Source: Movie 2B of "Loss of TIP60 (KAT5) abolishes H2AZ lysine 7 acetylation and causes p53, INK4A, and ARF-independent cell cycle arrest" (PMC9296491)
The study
The authors delete the TIP60 gene in cultured cells, using inducible Cre or doxycycline-inducible CRISPR/Cas9, and examine proliferation, survival, histone acetylation and gene expression.

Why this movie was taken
It follows individual human U2OS osteosarcoma cells carrying Cas9 and a doxycycline-inducible guide RNA against TIP60. They had been in doxycycline for 3 days before filming started; Movie 2A shows the untreated control. Editing is not complete in every cell of such a population. The movie is one panel, an overlay of brightfield, GFP (the marker of the inducible guide RNA construct) and SiR-DNA, a live DNA stain. Colours are not listed; green is presumably GFP and red SiR-DNA. 3D confocal imaging (Leica SP8), one time point every 5 min; the printed clock runs from 0 to 1265 min, about 21 h. Whether each frame is a projection is not stated for the movie. Scale bar 40 µm.

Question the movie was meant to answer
How do the cells and their DNA behave over this period after TIP60 deletion was induced, including in any cell that enters division?

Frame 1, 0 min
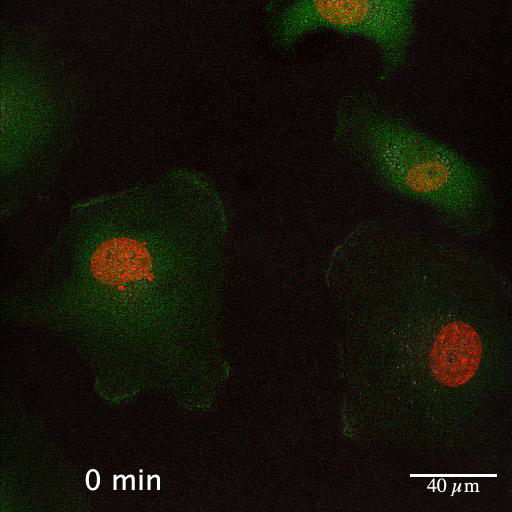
These U2OS osteosarcoma cells are all in interphase, three days after guide RNA induction began, so Cas9 has had time to cut TIP60 and existing protein time to decay. TIP60 is the catalytic subunit of the NuA4/TIP60 complex. It acetylates histone H4 and H2A variants, which keeps promoters active, and it helps cells signal and repair DNA breaks. The movie tests whether cells losing it can still cycle, condense and segregate their chromosomes, and survive.

SiR-DNA shows intact nuclei with decondensed chromatin and dark gaps that are probably nucleoli; none contains mitotic chromosomes or the collapsed chromatin of apoptosis. The cells remain attached, and two are very widely spread with ruffled, lamellipodia-like edges. Their nuclei are about 25–30 µm long, against under 20 µm in the slender neighbour, which could mean extra DNA content, a late cycle stage or simply flattening. The left cell carries small DNA bodies against its nucleus, probably micronuclei or nuclear buds left by an earlier faulty division or DNA damage. U2OS cells are chromosomally unstable anyway, so this cannot yet be attributed to TIP60 loss.

GFP is strong in the slender and uppermost cells and barely detectable in the lower right one. It marks the guide construct, not editing, so each cell's TIP60 status is unknown.

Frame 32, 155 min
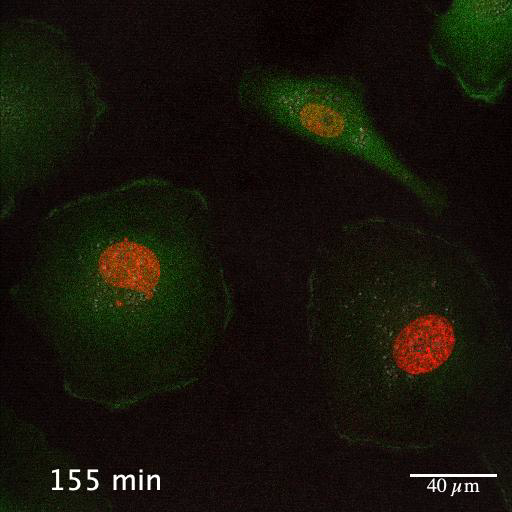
The cells stay in interphase but remain motile and well attached, so the cytoskeleton and adhesions still work despite the induction. The slender, strongly GFP-positive cell polarises and migrates about 55 µm, almost entirely in the first 50 min. It contracts into a compact shape, then its nucleus stalls while it sends a process back toward where it came from. That process thins by 155 min, perhaps as a protrusion that failed to pull the cell along. The uppermost cell crawls out of view; the bright cell entering later may or may not be the same one.

The two large cells travel less but extend ruffling lamellae around much of their margins, and the lower right cell's nucleus turns and shifts inward. Its SiR-DNA signal brightens within 25 min without shrinkage or chromosome formation, so dye uptake or focus explains this better than mitotic entry.

In the left cell, one DNA body now sits apart from the nucleus, supporting a micronucleus, while another stays attached as a probable bud.

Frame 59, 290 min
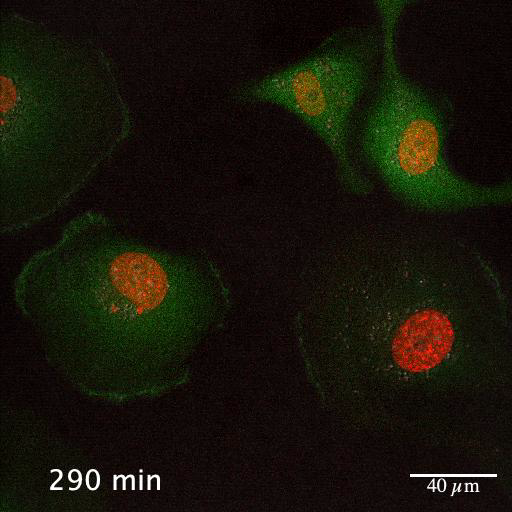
The cells remain in interphase, and the strongly GFP-positive ones are the most motile, so the guide construct's presence has not stopped actin-driven migration. The bright cell from the upper margin carries its nucleus about 60 µm between 200 and 290 min, its body narrowing around 220 min and then widening, with long processes left attached. It slows beside the slender cell, perhaps through contact inhibition, though a gap still seems to separate them. The slender cell repeatedly extends, retracts and re-spreads while its nucleus moves little, probably because no protrusion stays dominant.

The large left cell draws in its upper margin while ruffling elsewhere. Its second DNA body separates visibly from the nucleus around 205–245 min before lying against it again by about 275–290 min, so my earlier "bud" is more likely a second micronucleus, unless a thin bridge lies out of focus. The far-left cell's nucleus also brings small DNA bodies into view, so probable micronuclei occur in more than one cell, with TIP60 loss still unproven as their cause.

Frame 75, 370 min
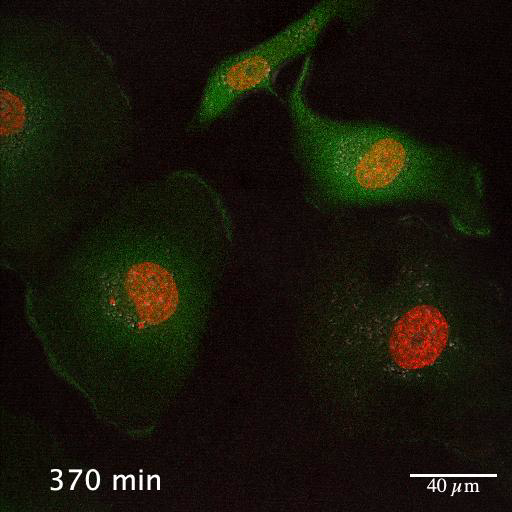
The two strongly GFP-positive cells probably show contact inhibition of locomotion, which strengthens my earlier guess: the gap between them closes by about 315–330 min, then they part. The slender cell's process beside its neighbour thins into a trailing fibre by 345–355 min and is mostly withdrawn by 370 min. Its nucleus moves about 30 µm away, mostly after 330 min, as its front elongates in the opposite direction. In other cells, contact locally lowers Rac and raises Rho, so protrusion stops and myosin pulls the edge back; independent repolarisation could look similar. The neighbour's nucleus first drifts toward the contact, then reverses after about 345 min; the cell pulls in its long upper process and builds a ruffled lamella on the far side.

The large left cell spreads upward and elongates, keeping both probable micronuclei. No nucleus condenses or fragments, so more than six hours have passed without mitosis or death in view, too short to indicate arrest.

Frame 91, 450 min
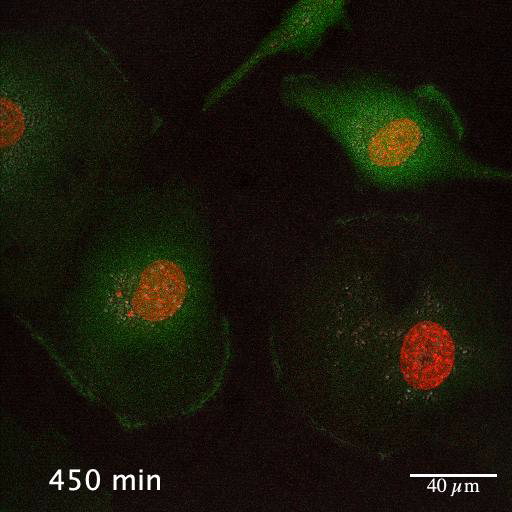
The two strongly GFP-positive cells keep separating, but neither holds the polarity it had after contact. The slender cell migrates out of view, its nucleus moving roughly 55 µm by 410 min. More than half of that comes after 395 min, as the end facing the left cells becomes a tail. The tail's tip barely moves, so its adhesions probably resist while myosin pulls the body forward; the nucleus then stalls near the margin until about 435 min.

Its neighbour's upper process thins to a retraction fibre by 385 min and disappears by 395 min. The cell then rebuilds a broad lamella toward the vacated side, while the far-side lamella narrows into a process. That polarity reversal means its contact response was short-lived; release from contact or spontaneous Rac fluctuation could explain it.

The large cells reshape their ruffling margins, and the left one keeps both probable micronuclei. No visible nucleus enters mitosis or apoptosis.

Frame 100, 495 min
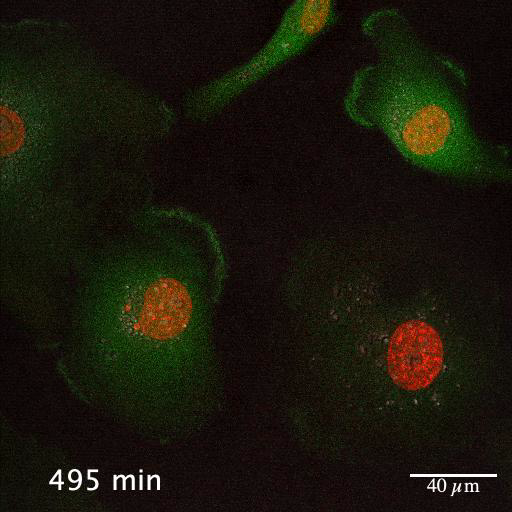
Both strongly GFP-positive cells repolarise again, so their actin machinery still builds new fronts quickly, but no polarity lasts long. The slender cell reverses: its nucleus re-enters view by 460 min and moves inward, while its pointed tail broadens and advances toward the far-left cell. The former tail has become a protruding end, probably because Rac-driven actin assembly returned there, so its departure was not sustained migration.

Its neighbour's process toward the vacated side thins by 465–470 min and is pulled in, as a new lamella grows upward and brief ruffles form elsewhere. Its nucleus stays put until about 480 min, then moves about 15 µm by 495 min as the opposite, right-hand process broadens. Competing fronts may have stalled it until one side released. It also pulls back from near the lower right cell, but contact is unclear.

The left cell rebuilds its upper lamella after 480 min, and both probable micronuclei travel with its nucleus. Chromatin stays interphase in every visible nucleus.

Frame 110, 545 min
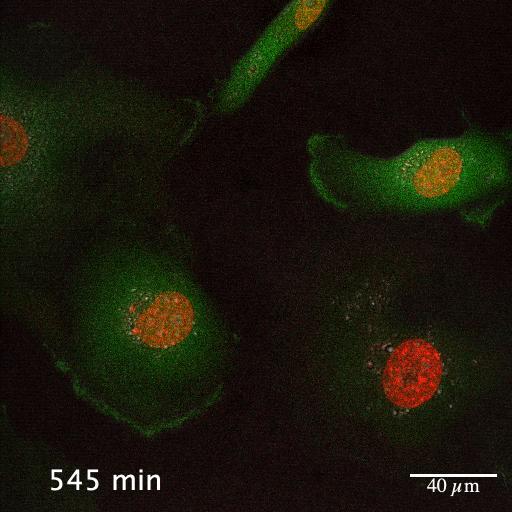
The strongly GFP-positive cells switch fronts within minutes, so actin assembly and myosin contraction remain vigorous. The right-hand cell's broad process thins to a fibre by 510 min, and its nucleus moves back about 18 µm, so that process did not become a lasting front. Upper and lower lamellae compete at 520 min; the lower one wins and fans out by 535 min. The nucleus then follows about 38 µm, over half of it after 535 min, as the upper side withdraws and the front reshapes toward the left cell.

The slender cell's tip reaches the far-left cell's edge around 505 min, recoils nearly 30 µm by 510 min, then extends back to the edge by 530–535 min and shortens more gently. This again fits contact inhibition, though weak adhesion could also cause recoil.

The left cell replaces its upper lamella with a broad lower one, keeping both probable micronuclei. Nine hours in, every visible nucleus remains in interphase.

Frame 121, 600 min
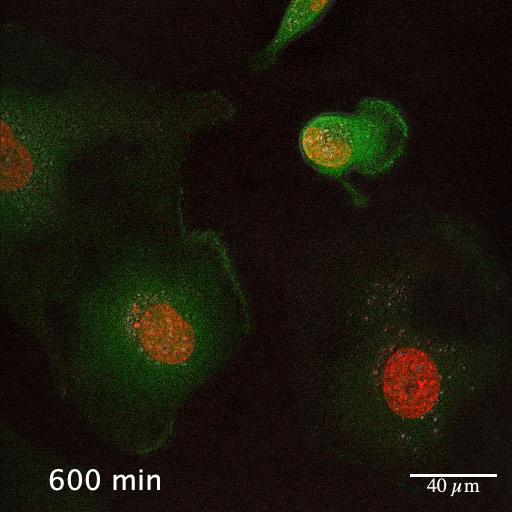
The right-hand strongly GFP-positive cell migrates by contracting forcefully and then repolarising, with its chromatin still in interphase. Its left process narrows by 555 min as ruffles form along its upper side, and these become one broad lamella by 565–570 min while the opposite end is pulled in. Its nucleus then travels about 45 µm between 565 and 590 min, as the cell collapses into a compact body with thin retraction fibres. Myosin pulling against released adhesions probably drives this.

By 600 min the nucleus has drifted back slightly and lies against the rounded rear, while a new ruffled lamella opens on the opposite side. That lamella, with no chromosome formation, argues against mitotic rounding so far.

The slender cell's tip withdraws about 30 µm by 570 min, reaches back to the far-left cell's edge by 580 min, then recoils again. Repeated recoil supports contact inhibition, although the withdrawal before 580 min may be spontaneous. The left cell shifts its main ruffling edge from its lower to its upper right margin, keeping both probable micronuclei.

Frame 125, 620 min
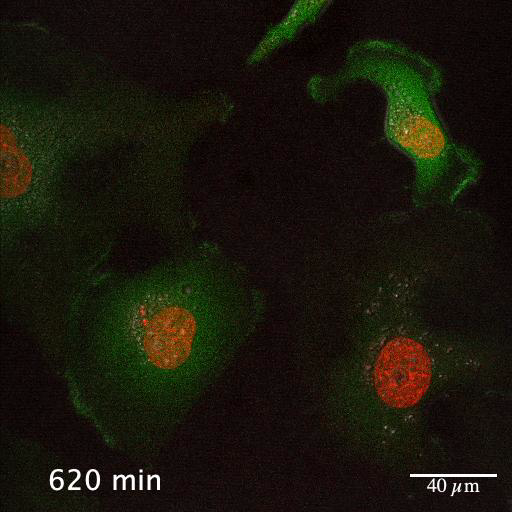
The right-hand strongly GFP-positive cell re-spreads and migrates quickly, so its earlier compaction was not mitotic rounding. Its new lamella widens into a crescent-shaped front by 605–610 min, while the last rear fibre disappears. The nucleus follows steadily, about 11 µm every 5 min and roughly 43 µm in all. By 615 min the front is splitting: the middle stops ruffling and the two ends stretch apart, leaving the nucleus in a waist by 620 min. Probably actin assembly persists at the ends while myosin tension suppresses the middle. The lower front nears the lower right cell's upper edge, but contact is unclear.

The slender cell's tip reaches the far-left cell's margin at 605 and again at 615 min, recoiling 15–20 µm within 5 min each time. This tight link to touching strengthens contact inhibition.

The left cell moves its ruffling to its lower left margin as its nucleus turns, keeping both probable micronuclei. Chromatin stays interphase.

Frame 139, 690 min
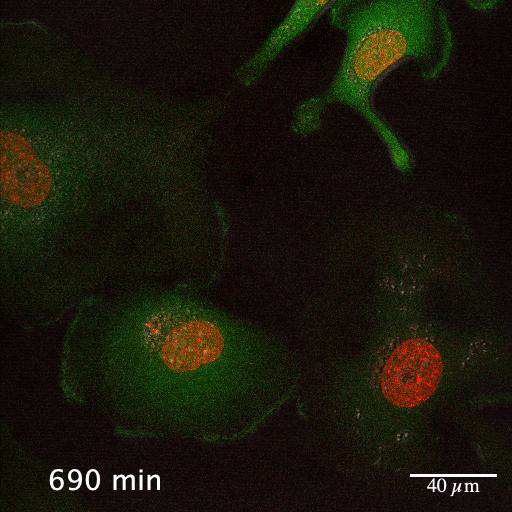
The right-hand strongly GFP-positive cell reverses after its lower front neared the lower right cell. That front collapses to a point by 630 min, and the nucleus moves about 40 µm by 645 min, first sideways, then upward, before slowing. A new ruffled front fans out below by 655 min and reaches the neighbour's faint margin around 665–680 min. By 690 min it has shrunk to a thin, knobbed process, while a lamella opens on the opposite side. Two withdrawals at the same border favour contact inhibition, though touching remains hard to prove.

The slender cell's tip meets the far-left cell around 655 min but draws back only about 9 µm by 690 min, so its recoil is not uniformly sharp.

The far-left cell advances a ruffling lamella as the left cell's upper margin retreats and its body spreads toward the lower right cell. The left nucleus looks notched. Its probable micronuclei lie among perinuclear granules, so lysosomal DNA or dye is possible. Visible chromatin stays interphase.

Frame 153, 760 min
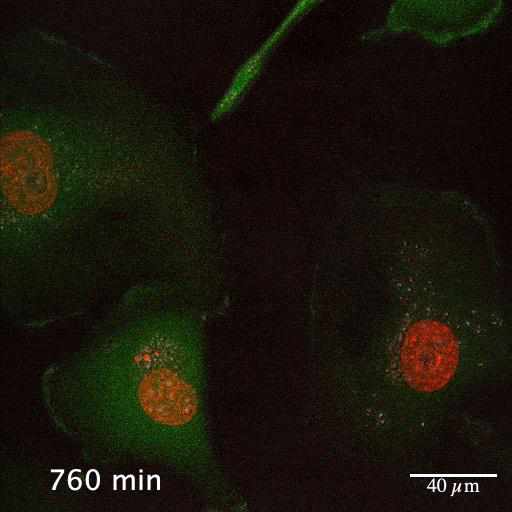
The large left cell repolarises, drawing in its side nearest the lower right cell while its left lamella withdraws and rebuilds. After 735 min the right margin pulls in about 40 µm and becomes concave, leaving a tail, probably through myosin tension between the remaining adhesions. Contact inhibition could trigger this, but touching is unclear.

Its nucleus moves about 26 µm, mostly after 735 min, while the small DNA bodies move only about half as far and stay within the granule cluster. I said earlier that they travel with the nucleus; they now look untethered, which fits free micronuclei or DNA in lysosomes.

The far-left cell's nucleus, now almost wholly in view, is bilobed and covers at least 650 µm², against a median near 280 µm² in the untreated cells of Movie 2A. Extra DNA from an earlier failed division is a good guess, though flattening adds area and two overlapping nuclei could look the same.

The right-hand strongly GFP-positive cell leaves view by about 725 min; a broad lamella entering later may be its own. The slender cell's tip reaches the far-left cell by 715 min, recoils slightly, then stays anchored as its shaft thins, probably because its body has moved off. Visible nuclei remain in interphase.

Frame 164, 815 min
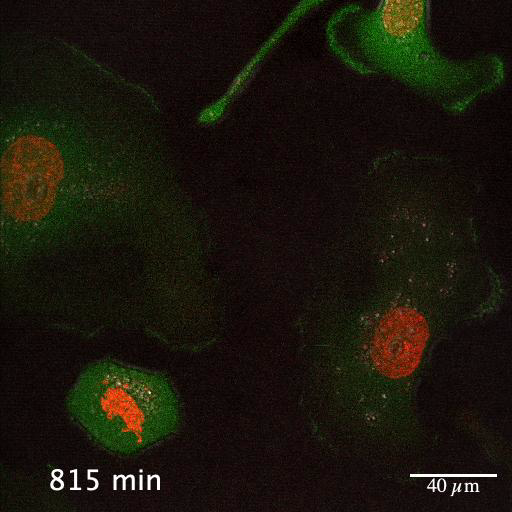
The large left cell enters mitosis, the first mitosis seen here, so doxycycline induction has not blocked CDK1 activation or chromosome condensation in this cell, whose editing status is unknown. It still ruffles on its right side at 780 min, then withdraws its lamellae and its tail by 805 min, probably as CDK1 dismantles adhesions and RhoA stiffens the cortex. GFP looks brighter, probably because the cell thickens.

Its nucleus keeps a smooth outline through 810 min, when its chromatin has turned coarse and clumped, as in late prophase. By 815 min SiR-DNA marks a bright, ragged mass with projecting arms, covering about a third less area. The envelope has therefore probably broken down within 5 min, placing the cell in prometaphase, so entry itself is prompt. Intact cell edges without blebs argue against apoptosis. Small DNA bodies remain near the granules, with one or two close to the chromosomes, so their inclusion in the spindle is unclear.

The far-left cell advances as its neighbour rounds up. A strongly GFP-positive cell returns, splitting its front in two. Other visible nuclei stay in interphase.

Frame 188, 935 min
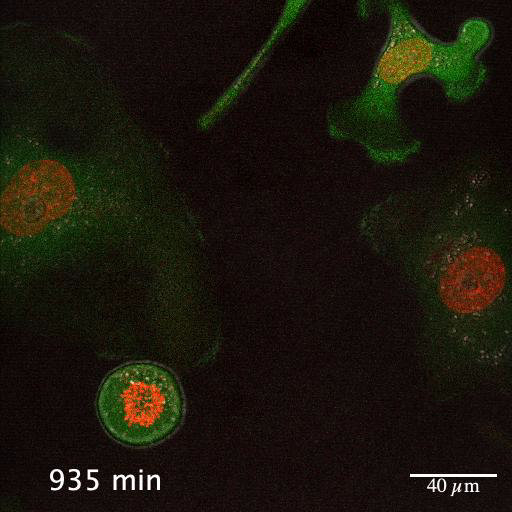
The large left cell is held in mitosis: two hours after probable envelope breakdown, it has not separated its chromosomes. In the untreated control (Movie 2A), filmed with the same dye and interval, nine mitoses that can be followed reach anaphase 20–50 min after breakdown. The spindle checkpoint is therefore probably restraining APC/C because some kinetochores lack stable attachment. SiR-DNA marks a ring with an open centre by 825–835 min, then a persistent rosette; this could be unfinished congression or a plate viewed along the spindle axis. Small DNA pieces protrude or lie outside it around 875–895 min, suggesting unaligned chromosomes or former micronuclei. The cell rounds to about 40 µm across with an intact edge, so it is still alive. TIP60 acetylates Aurora B at kinetochores in other work (PMC10661750), which could link its loss to faulty attachment. The prompt control mitoses make dye or light a less likely sole cause, though this enlarged cell may be more sensitive.

The strongly GFP-positive cell and the lower right cell bring their fronts close by 835–855 min, then both withdraw and repolarise, again fitting contact inhibition. The latter's nucleus moves about 45 µm, mostly before 895 min, and stays in interphase.

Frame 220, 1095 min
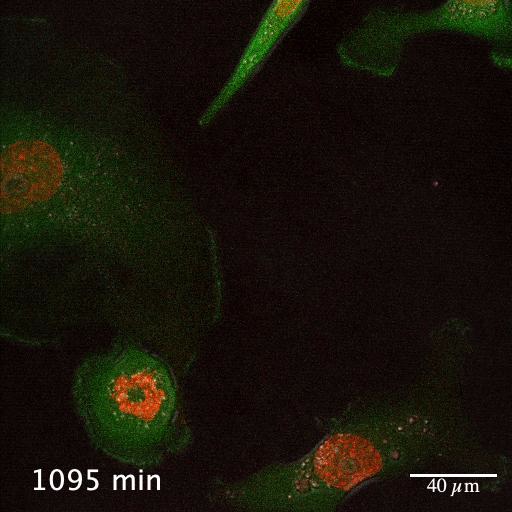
The large left cell leaves mitosis without visibly dividing, most likely by mitotic slippage. It stays round through 1085 min, about 4.5 hours after probable envelope breakdown, which strengthens the case for a sustained checkpoint arrest. Its chromosome rosette slowly tightens, from about 400 to 310 µm² by 1065 min, as expected of continued condensation. It then abruptly contracts to about 250 µm² at 1075 min and reopens, within 20 min, as a larger ring with a clear open centre.

By 1090 min the cell pushes out a ruffled margin, as expected when falling CDK1 activity lets adhesions and Rac-driven protrusion return. In other arrested cells, slow cyclin B degradation ends mitosis with the checkpoint still active, giving tetraploid cells (PMC3772928). The contraction probably marks the exit itself: chromosomes may be drawn toward a pole as forces pushing them outward fall. A control plate seen along its axis also contracts at anaphase, but its two daughters soon become visible; here no furrow or second set appears. Brief anaphase in depth therefore remains possible. The intact, ruffling edge argues against death.

The lower right cell's front meets or nearly meets the strongly GFP-positive cell's around 960 min, then both repolarise, again fitting contact inhibition. Its nucleus travels about 110 µm away by 1070 min, trailing a forked tail that is then withdrawn, and remains in interphase.

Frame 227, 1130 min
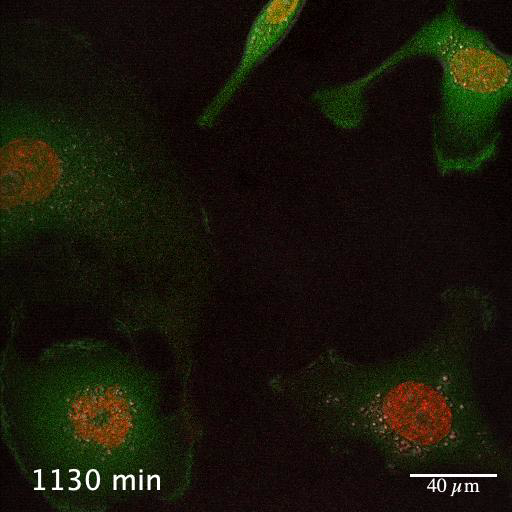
The large left cell continues its return to interphase as one undivided cell, which strengthens mitotic slippage. It spreads from about 54 to 90 µm across, pushing out ruffled lamellae as adhesions reform, while GFP dims, probably because the body thins. SiR-DNA still marks one ring with an open centre, now dimmer, broader and less ragged, as expected of decondensing chromatin. No furrow or second chromosome mass appears even after flattening, so an off-plane anaphase with two lasting sets is now unlikely. Donut-shaped nuclei arise elsewhere when centrosomes fail to separate in mitosis (PMC8307450), so chromosomes may have surrounded a single spindle pole; that geometry is a guess here, and envelope reassembly cannot be seen. Granules crowd the ring, hiding the fate of the earlier DNA bodies.

The lower right cell's nucleus advances about 40 µm, slowing after 1120 min, as its rear tail thins and pulls in and a new left lamella opens. The right-hand strongly GFP-positive cell's lower lamella overtakes its left process, which narrows to a stalk while the nucleus follows the lower front.

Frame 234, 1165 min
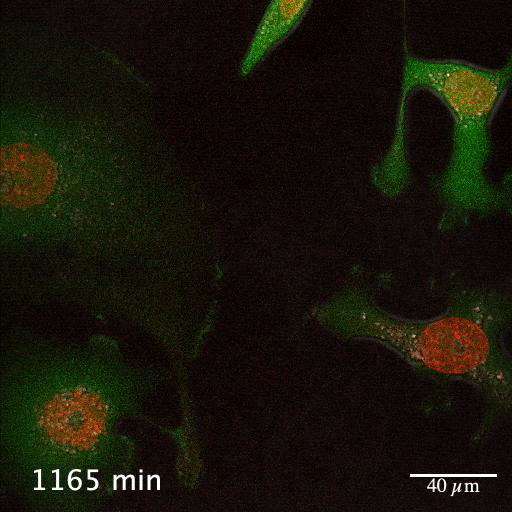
The large left cell keeps recovering as one undivided interphase-like cell, which again fits mitotic slippage. It crawls leftward, carrying its chromatin steadily about 13 µm, while its right margin pulls back into thin strands near the far-left cell's lengthening tail. SiR-DNA now marks a rounder, smoother mass with a smaller central opening, as decondensing chromatin in a probably re-formed donut nucleus would; a nucleolus or granules could also darken the centre. No second chromosome mass appears.

The lower right cell's nucleus travels about 35 µm up toward the right-hand strongly GFP-positive cell, fastest between 1140 and 1155 min. Its lower edge turns smooth and concave, probably under myosin tension, and its left side narrows into a process. That neighbour drives a lamella toward it, but the front breaks into small ruffles by 1155 min without clear contact.

The slender cell's tail stays anchored until 1150 min, then recoils about 20 µm within 5 min, as expected when adhesions finally release.

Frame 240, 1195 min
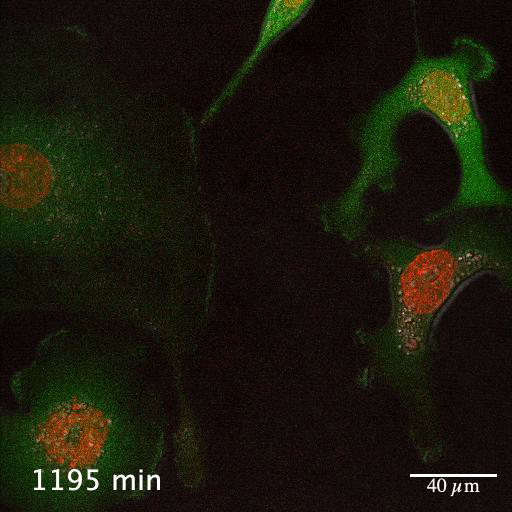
The lower right cell pushes its body into the border with the right-hand strongly GFP-positive cell, while that neighbour redirects its protrusions. The GFP-positive cell's ruffled lower front meets or overlaps the other's upper lamella around 1180 min, then flattens and narrows. By 1195 min its left stalk has re-broadened into a lamella and a new ruffle has opened at its upper right. Yet the lower right cell's nucleus keeps advancing, about 32 µm in all, and turns upright as the left process withdraws and a lower one ruffles. Any contact inhibition is therefore one-sided here; established traction probably outlasts it.

The slender cell extends a thin process about 30 µm to the far-left cell's margin by 1185 min, without recoil by 1195 min.

The large left cell re-spreads its right side and ruffles at its upper left, still undivided. Its chromatin keeps a small central opening but looks patchy and ragged, so the smoothing I described has not clearly progressed; granules obscure whether a donut nucleus has formed.

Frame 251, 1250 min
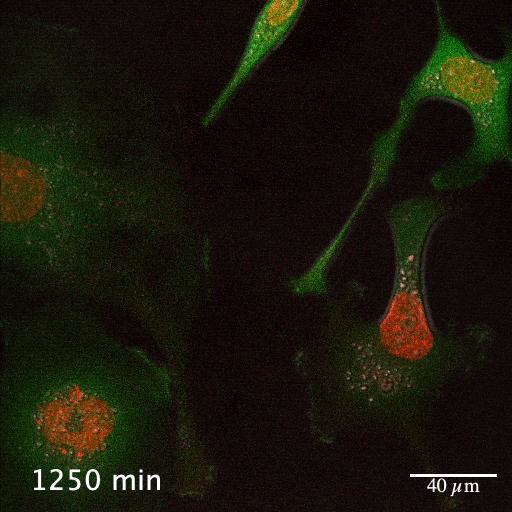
The lower right cell reverses its polarity, so "one-sided" contact inhibition was premature: it seems to have responded later than its neighbour. Its upper lamella narrows from 1215 min into a stalk as a broad ruffled lamella fans out below. The nucleus barely moves until 1230 min, then travels about 25 µm downward, mostly after 1240 min. In the narrow neck it thins from about 23 to 19 µm wide without lengthening, then becomes bell-shaped at 1250 min, wide at its leading end, so myosin tension is probably squeezing it through the constriction into the new front.

The strongly GFP-positive neighbour's nucleus retreats about 13 µm. Its left lamella thins to a stalk whose end shrinks, extends and re-splays, while its right process withdraws, then forms a lobe toward the other cell's stalk by 1250 min.

The slender cell keeps its tip anchored as its body moves inward, without recoil.

The large left cell remains undivided over 2.5 h after it began re-spreading. Its chromatin ring widens slightly and keeps its central opening, with small DNA pieces at its rim, which supports a donut-like, possibly irregular nucleus after slippage. No cell shows apoptosis.

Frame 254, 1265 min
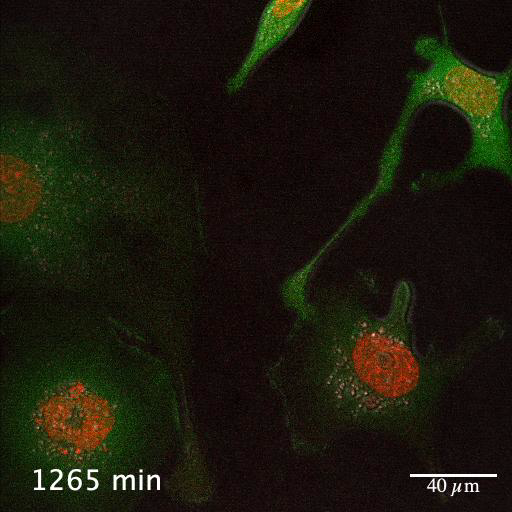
The lower right cell completes its reversal by pulling in its former front. The stalk shortens about 38 µm, more than half of it after 1260 min, as if its adhesions let go and myosin reeled it in. The nucleus advances about 20 µm, slowing, and springs from bell-shaped to oval once free of the neck, so the squeezing was elastic and reversible. The strongly GFP-positive neighbour's process end splays onto or beside this cell's left margin, while new lobes form near its nucleus and its right lobe shrinks. The slender cell's tail finally releases, recoiling about 15 µm by 1255 min.

The large left cell ends undivided, its chromatin ring and rim pieces unchanged, nearly three hours after re-spreading began. This supports slippage into a probably tetraploid state, whose later fate is unseen. The only mitosis filmed failed and no cell visibly died, which fits impaired segregation after TIP60 loss; but this is one cell of unknown editing status, from an unstable line.

